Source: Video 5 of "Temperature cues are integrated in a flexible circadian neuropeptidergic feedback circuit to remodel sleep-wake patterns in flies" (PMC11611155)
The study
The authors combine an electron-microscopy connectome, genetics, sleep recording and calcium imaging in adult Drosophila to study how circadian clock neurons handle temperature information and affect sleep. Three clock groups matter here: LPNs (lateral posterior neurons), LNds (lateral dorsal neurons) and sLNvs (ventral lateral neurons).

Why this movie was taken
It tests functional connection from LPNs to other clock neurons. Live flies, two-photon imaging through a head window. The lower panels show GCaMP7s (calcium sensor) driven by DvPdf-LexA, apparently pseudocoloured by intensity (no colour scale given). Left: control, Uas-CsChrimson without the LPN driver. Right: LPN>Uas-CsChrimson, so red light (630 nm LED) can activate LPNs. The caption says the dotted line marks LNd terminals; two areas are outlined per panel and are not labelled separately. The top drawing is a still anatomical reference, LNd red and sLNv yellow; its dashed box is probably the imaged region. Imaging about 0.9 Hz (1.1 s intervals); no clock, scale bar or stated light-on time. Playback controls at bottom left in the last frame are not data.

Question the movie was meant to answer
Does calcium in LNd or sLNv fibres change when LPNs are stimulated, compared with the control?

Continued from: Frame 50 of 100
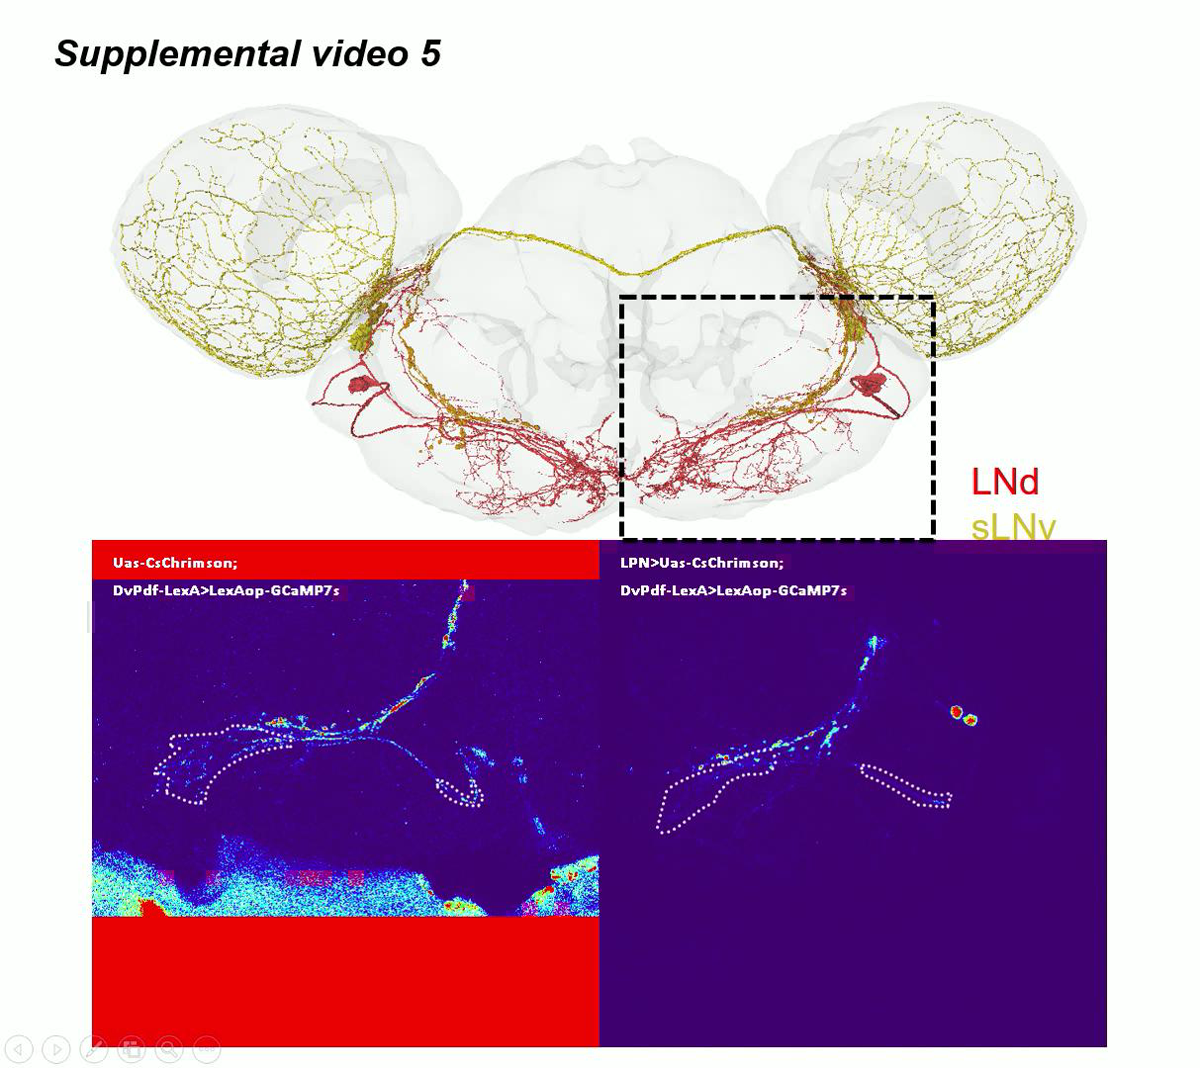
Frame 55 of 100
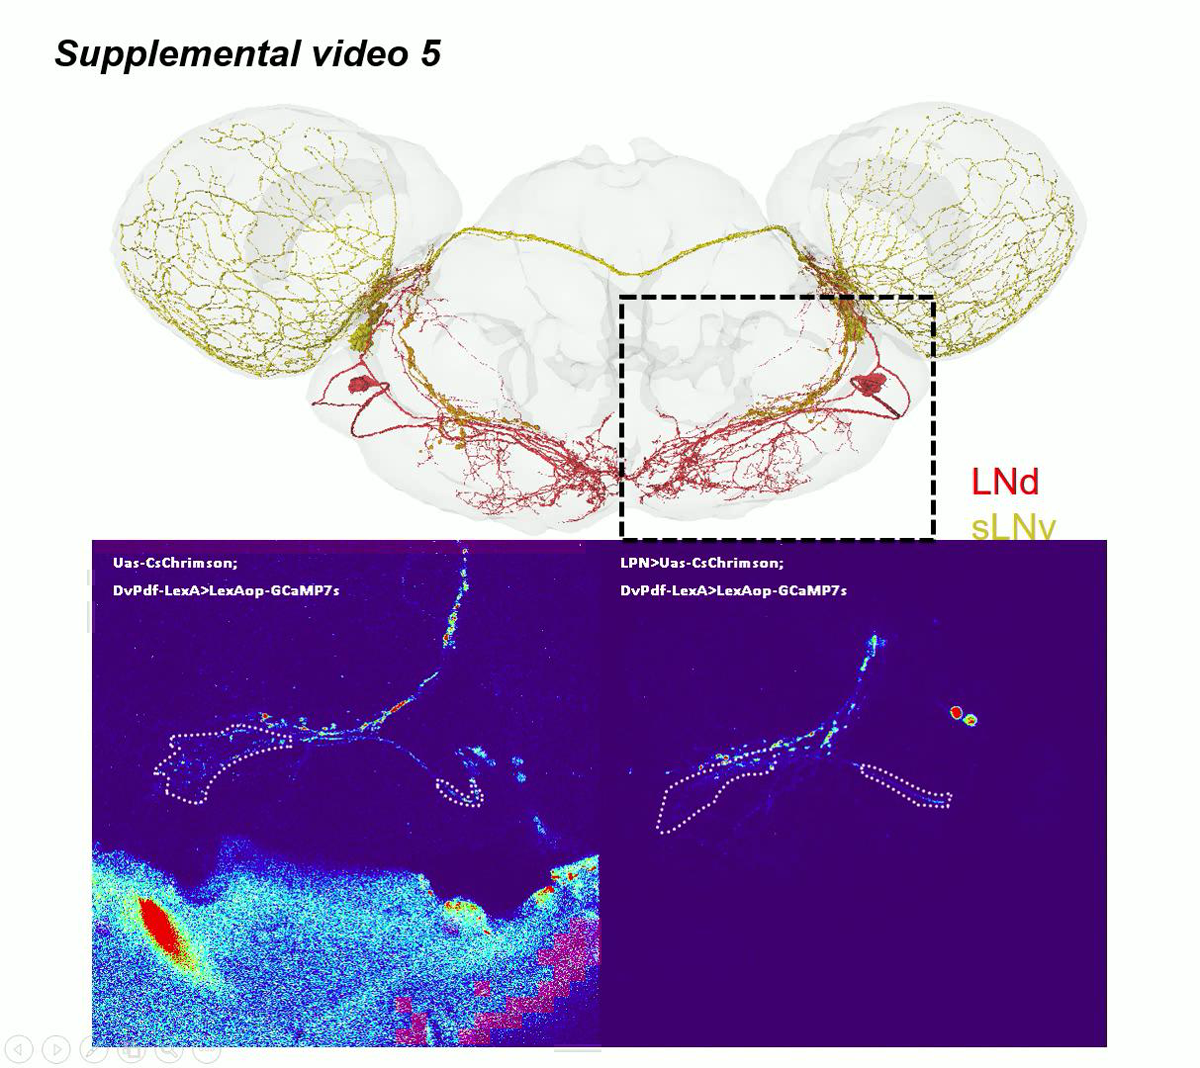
The LNd terminals in the LPN>CsChrimson fly begin regaining calcium in the second scan after their light ended, probably 1 to 2 seconds into the dark. GCaMP7s roughly doubles in the lateral outlined neurite, to a little over half its pre-light level, and the strand leading to it from the bundle and the fine branches below the bundle climb back to about 80%. The deeper part of the medial outlined arbor has hardly moved. The fibres that return are those that faded during the light, while the bundle, probably including sLNv varicosities, keeps its level, so bleaching or damage cannot easily explain the earlier fall.

The likely cause is that LPNs have stopped releasing an inhibitory signal, letting LNds resume firing. A short lag fits clearance of a transmitter or peptide, or second-messenger decay, and cannot choose among them.

The control's light has now ended too, without a comparable rebound: its medial LNd arbor and thin neurite stay faintly visible. A small depth shift could still mimic this weak recovery, so it needs to grow or persist.

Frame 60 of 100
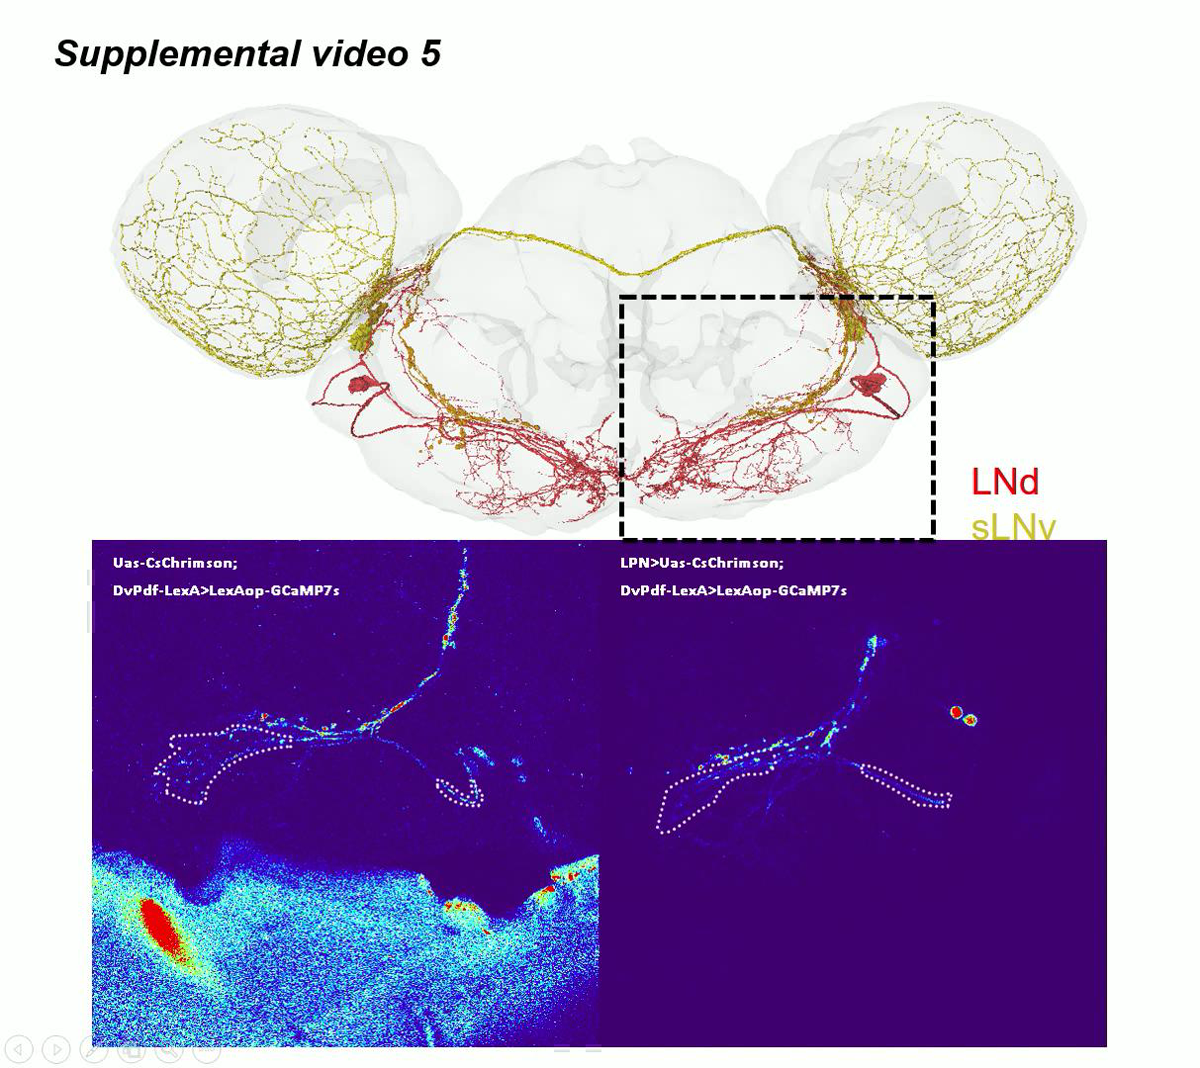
The LNd terminals in the LPN>CsChrimson fly continue to regain calcium in the third scan after their light ended, probably 2 to 3 seconds into the dark, so the recovery has passed the test set last time. GCaMP7s has strengthened in the lateral outlined neurite, to about 70% of its pre-light level, and the fine branches below the bundle are back to their full pre-light level. It has also returned to most of the medial outlined arbor, which lagged before, as faint strands running down from the bundle. The main bundle, probably including sLNv varicosities, keeps its level, while strands along its lower edge, which dimmed during the light, are bright again and may be LNd fibres.

A fall during LPN drive and a gradual return afterwards is what reversible inhibition predicts. LNds are probably resuming firing and calcium entry as the LPN signal clears. The return takes several scans where the fall took about one, which is compatible with peptide or second-messenger action, but GCaMP alone cannot identify the transmitter or show a direct contact.

The control's LNd terminals show no comparable rise and stay close to their earlier level. A depth shift is now less likely, though not excluded.

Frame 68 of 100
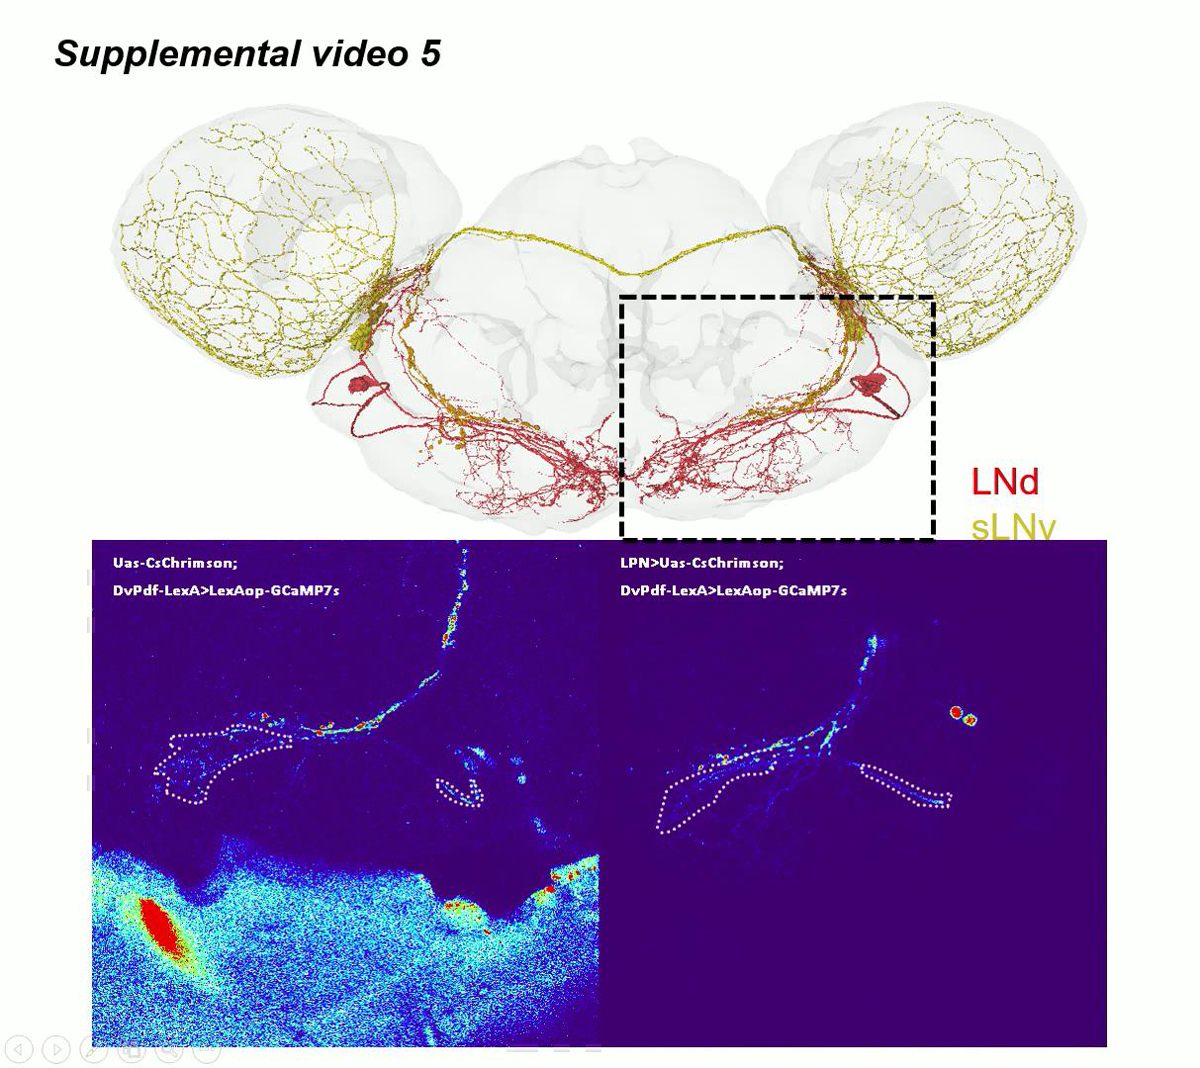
The LNd terminals in the LPN>CsChrimson fly hold the calcium they regained over two more scans, probably 3 to 5 seconds after their light ended. GCaMP7s is back to about its pre-light level in the medial outlined arbor and in the fine branches below the bundle. The lateral outlined neurite is still climbing slowly, to roughly 85% of that level. LNds have therefore nearly returned to their resting activity, most of the recovery having come within about three scans of the light ending. The bundle, probably including sLNv varicosities, still shows no clear response.

The control's thin neurite first stays visible, then fades as its upper arch dims, the same swing seen before and during its light. Its bundle also slides slightly sideways in the first of these scans, direct evidence of brain movement. The LPN>CsChrimson fly's LNd signal instead fell during the light and returned after it, which keeps reversible LPN inhibition the better reading.

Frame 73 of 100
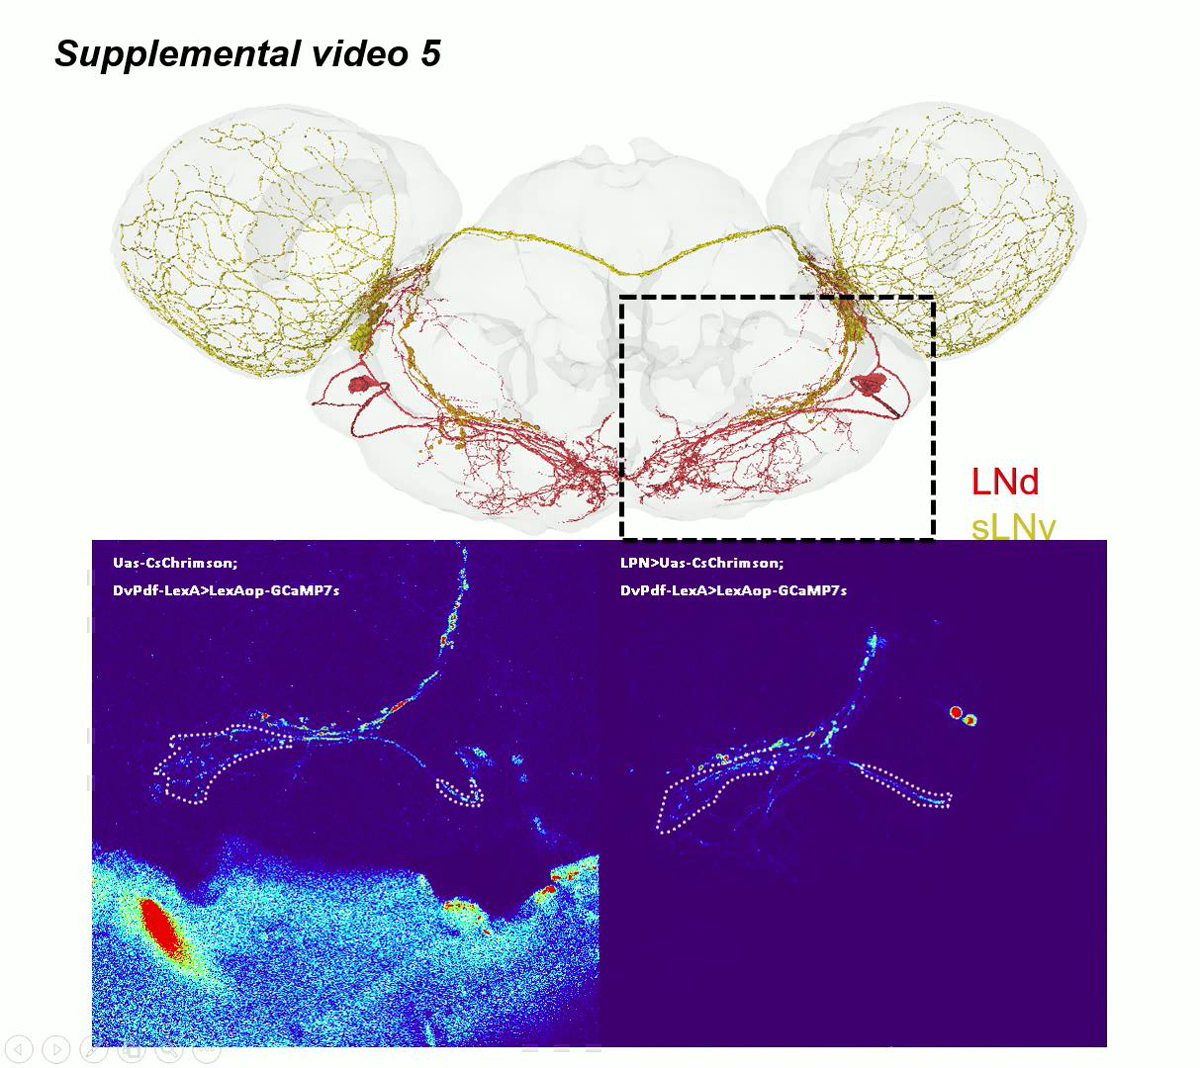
The LNd fibres in the LPN>CsChrimson fly brighten above their pre-light level in the sixth scan after their light ended, probably 5 to 6 seconds into the dark. GCaMP7s rises to about one and a half times that level in the medial outlined arbor, in the fine branches below the bundle and along the bundle's lower edge, and by about a fifth in the lateral outlined neurite. The strand joining that neurite to the bundle brightens too. The main bundle, probably including sLNv varicosities, does not change.

A rise shared by the same fibres that were held down could be a brief rebound, with LNds firing more than usual once LPN inhibition lifts. It could also be spontaneous activity or a slight change of focus, since it is a single scan in one fly.

In the control, the thin neurite and upper arch return, the familiar sign of brain movement, and its medial LNd arbor rises only slightly.

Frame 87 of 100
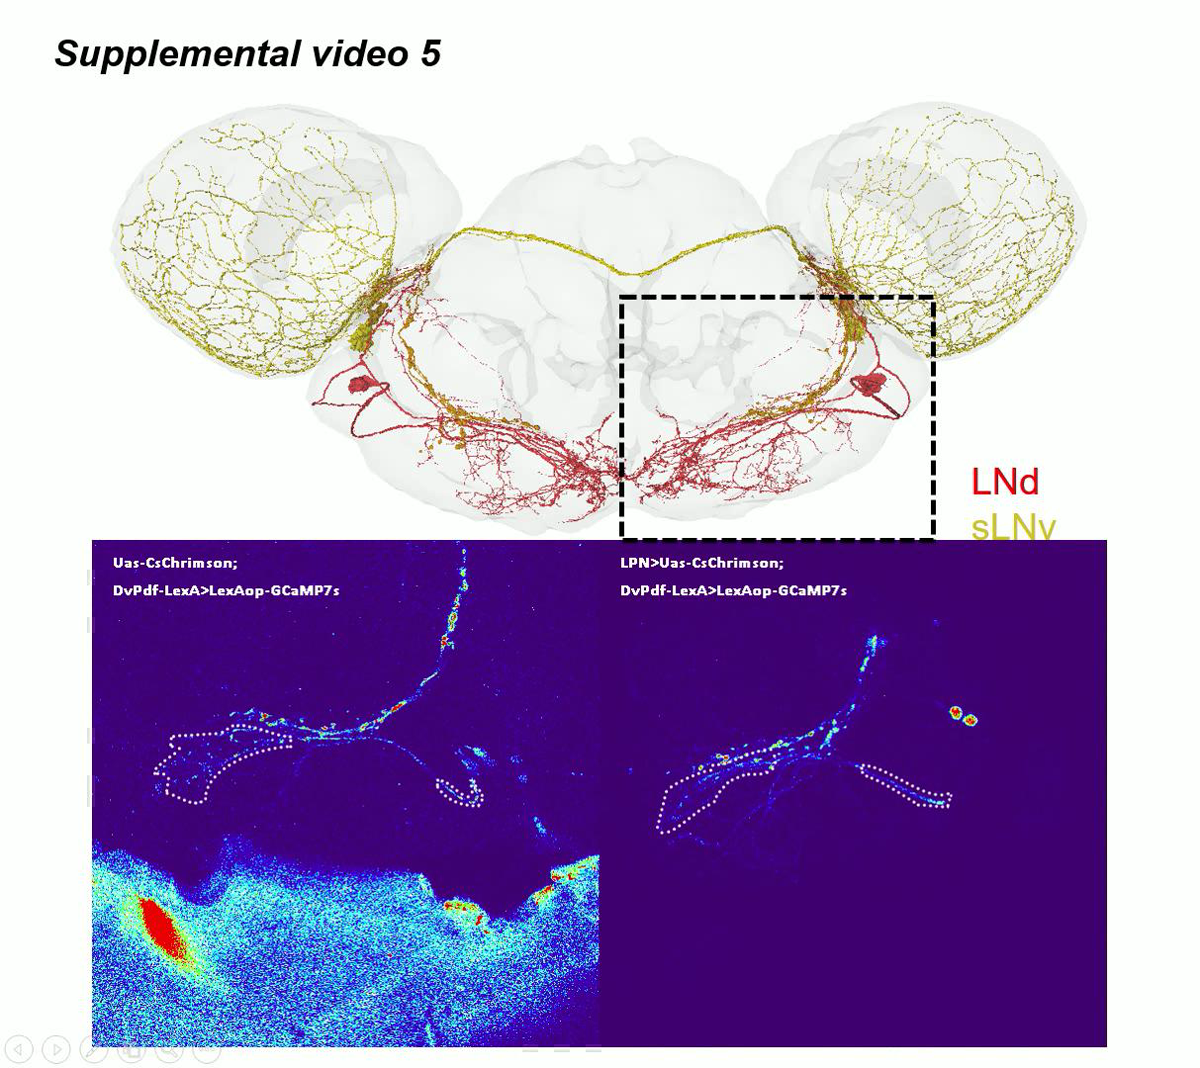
The LNd fibres in the LPN>CsChrimson fly fall back from their brief peak and then stay at or somewhat above their pre-light calcium over three scans, probably 6 to 9 seconds after their light ended. GCaMP7s in the lateral outlined neurite and the fine branches below the bundle returns to about the pre-light level, then edges up again by the last scan. The medial outlined arbor stays some 20 to 35% above it. The main bundle, probably including sLNv varicosities, stays flat.

LNds are therefore fully released from LPN inhibition, and may be mildly more active than before it. However, the two bright round spots beside the arbor also drift by about a pixel through the movie, so a slow change of focus could favour these fine branches.

The control's thin neurite stays visible, and its lateral patches brighten and dim as the bundle slides slightly, which fits continued brain movement. Its medial LNd arbor shows no sustained rise.

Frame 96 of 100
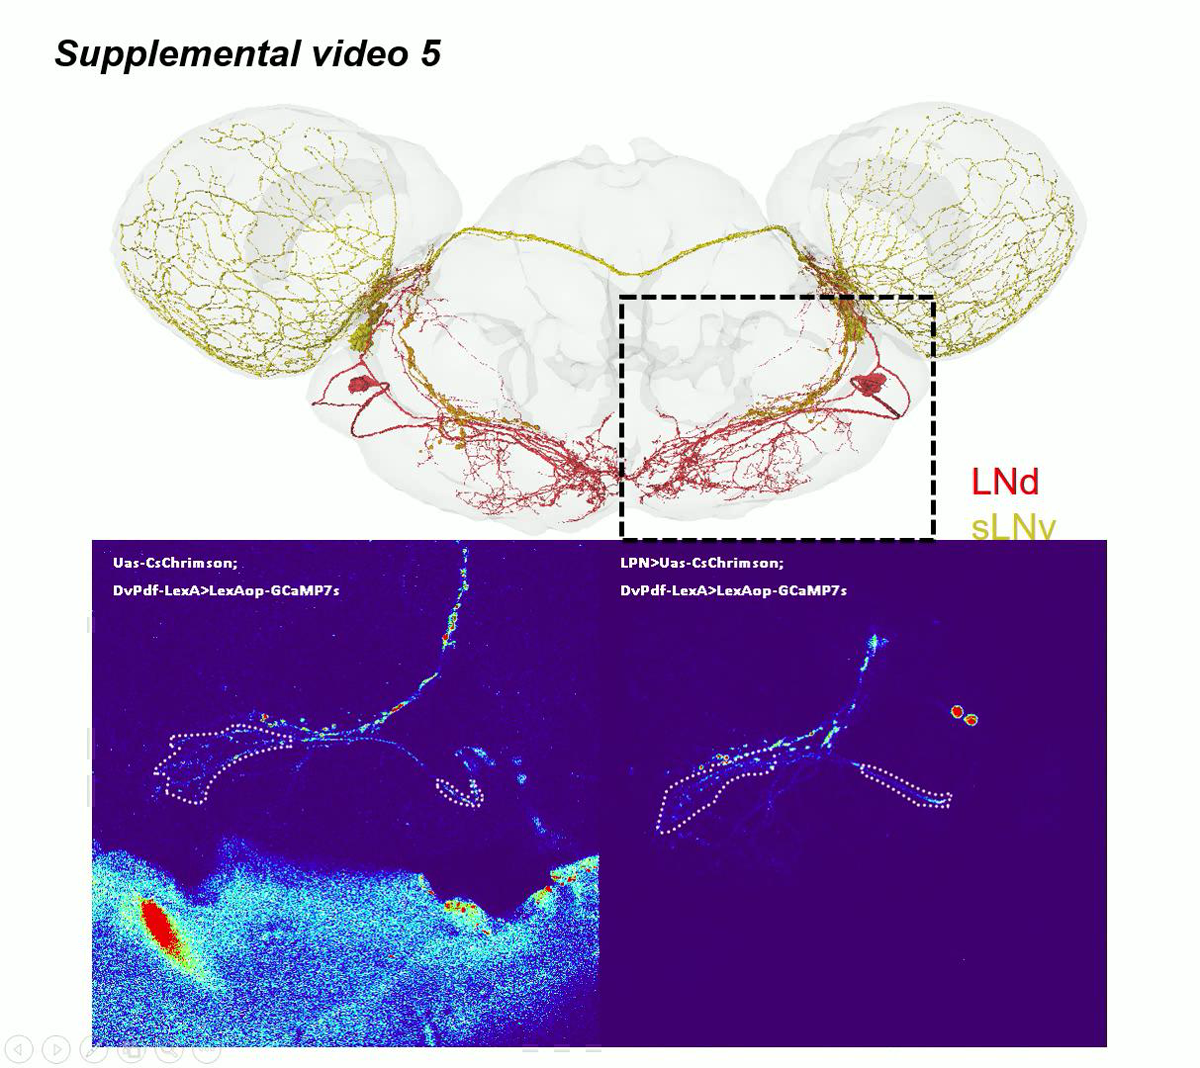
The LNd fibres in the LPN>CsChrimson fly keep their recovered calcium in the last new scan, probably about 10 seconds after their light ended. GCaMP7s is some 40% above its pre-light level in the medial outlined arbor, about a third above it in the fine branches below the bundle and slightly above it in the lateral neurite, so LPN inhibition leaves no deficit. The modest excess may be a rebound or slow focus drift. The image that follows is the movie's opening scan shown again, so its slightly dimmer branches are not a late decline.

Across the movie, LNd calcium falls during probable LPN drive and returns afterwards, while the main bundle, probably including sLNv fibres, shows no clear response. The control's LNd arbor has no matching fall and return. This supports reversible LPN inhibition of LNds. Because LNds promote evening activity in other work, such inhibition could let LPNs favour sleep, perhaps according to temperature, though neither is tested here. One dim recording per genotype cannot exclude movement, show a direct synapse or identify the transmitter; averaged traces from several flies would be needed.

